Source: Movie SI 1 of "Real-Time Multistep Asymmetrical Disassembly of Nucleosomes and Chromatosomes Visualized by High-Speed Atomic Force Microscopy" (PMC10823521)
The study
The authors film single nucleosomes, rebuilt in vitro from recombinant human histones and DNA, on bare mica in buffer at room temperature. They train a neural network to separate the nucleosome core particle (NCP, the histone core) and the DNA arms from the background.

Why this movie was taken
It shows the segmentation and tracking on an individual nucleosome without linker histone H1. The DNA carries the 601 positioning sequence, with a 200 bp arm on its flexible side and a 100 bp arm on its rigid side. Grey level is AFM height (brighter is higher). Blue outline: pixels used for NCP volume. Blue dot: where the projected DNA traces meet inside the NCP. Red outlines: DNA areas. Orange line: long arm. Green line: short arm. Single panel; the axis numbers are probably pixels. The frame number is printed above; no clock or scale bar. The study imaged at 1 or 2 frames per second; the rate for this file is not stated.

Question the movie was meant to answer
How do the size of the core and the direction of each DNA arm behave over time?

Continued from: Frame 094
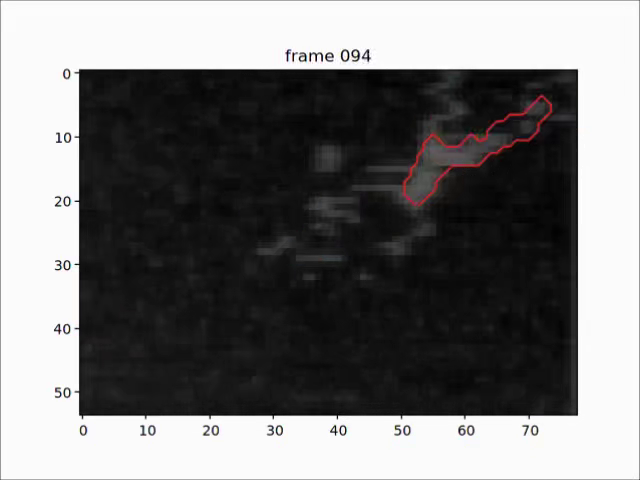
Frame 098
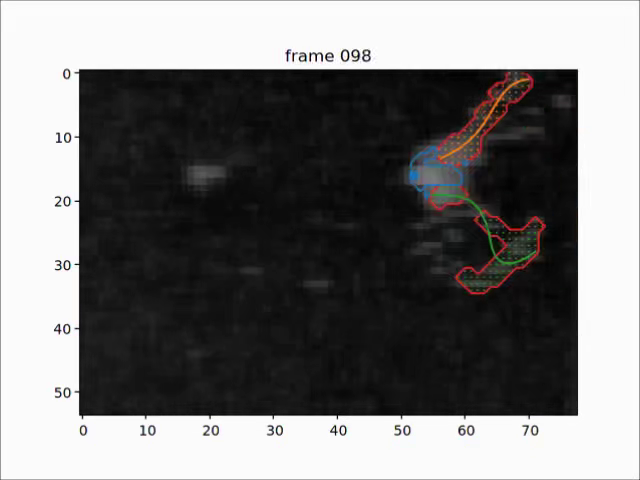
The nucleosome is probably disassembling, but some histones seem to stay with the DNA. After the coreless frame at 094, a spot about 2.0-2.3 nm high lies on the DNA in every frame, first at its inner end and then at its bend. That is higher than earlier strand junctions (up to about 1.7 nm) but below the 2.6 nm core seen before 087. Residual or rebound histones would explain it; tightly overlapping DNA is also possible.

The DNA responds as if largely freed from its wrap. Broken, DNA-height pieces first sweep a wide arc from the inner end, suggesting released DNA still mobile on mica. That arc then disappears, and the remaining DNA folds into a bent strand farther from the old core site, so some mica contacts probably released. It next opens into a V whose bend shifts back toward that site. Meanwhile a compact, unlinked particle appears well away and moves independently; it could be released histones or stray material.

At 098 the raised spot broadens to about the size of the small core at 092, so complete loss of histones is not established, nor is reassembly. The arm traces bridge gaps and switch strands, so their directions no longer report nucleosome geometry.

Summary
A nucleosome stores DNA by wrapping it around histones. This one comes apart in lasting steps. Until 009 the core is very steady at about 5 nm (scale from the study's own recording of this molecule). In one frame, at 010, it drops to about 3.7 nm on average and 70% of its starting volume, and stays there until 039. At 040-041 it drops again, to about 2.7 nm and a little under half the volume, and stays until 086. In the study's purified-particle recordings, one particle steps from about 3.9 to 2.7 nm and another stays near 2.4 nm, so hexasome and then tetrasome are the likely states: one H2A-H2B dimer lost, then the other. At 1 or 2 frames per second, the three states last about 5-10, 15-30 and 23-47 s.

From about 041 the arms form a loop with an outer fork. From 087 the small core falls again beside a separate particle, vanishes at 090, returns by 091 and is lost at 094. A raised spot on the DNA at 095-098 suggests that some histones remain or rebind.

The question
Core size falls in abrupt, lasting steps rather than gradually, with small fluctuations between them. Only a rise at 019 and the late disappearances reverse.

The arms move far more, but their average arrangement also changes with the steps. The exits lie about 90° apart before 010 and about 50° apart afterwards, mainly because the short arm moves to the long arm's side. They spread again to about 95° or more after 040. The long arm's outer part stays anchored through the first step. This fits opening first on the short, stiffer side, as force experiments find for 601 (PMC9388122), and the study attributes a large change in the short arm's direction to loss of the first dimer. One frame's angle does not report core size: mica and scan drag steer the DNA, arm identities become uncertain at 034, and false links lengthen the short-arm trace (048).

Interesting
1. The core pauses for about 30 frames between two sudden losses. I am confident of the steps and moderately confident that they are dimers, since height cannot name histones. A formaldehyde-crosslinked nucleosome from the same study, with unwrapping hindered, shows no comparable steps. Fluorescent H2A-H2B imaged with AFM would test the assignment.

2. The arms stay in a loop from about 041 to 089 without H1, in the smallest stable state. Freed DNA may simply settle side by side on mica; purified small particles in the same study also carry bundled arms. Cation-assisted contact or a crossing is possible. I am confident of the loop, not its cause. End-labelled DNA, with salt and surface varied, would test it.

3. At 090 the unlinked particle grows almost to core height as the DNA-bound core vanishes, and at 091 a core returns near its position. This could be histone release and recapture. Confidence is low to moderate, because stray material could coincide. Labelled H3-H4, and volumes calibrated on tetramers, would test it.

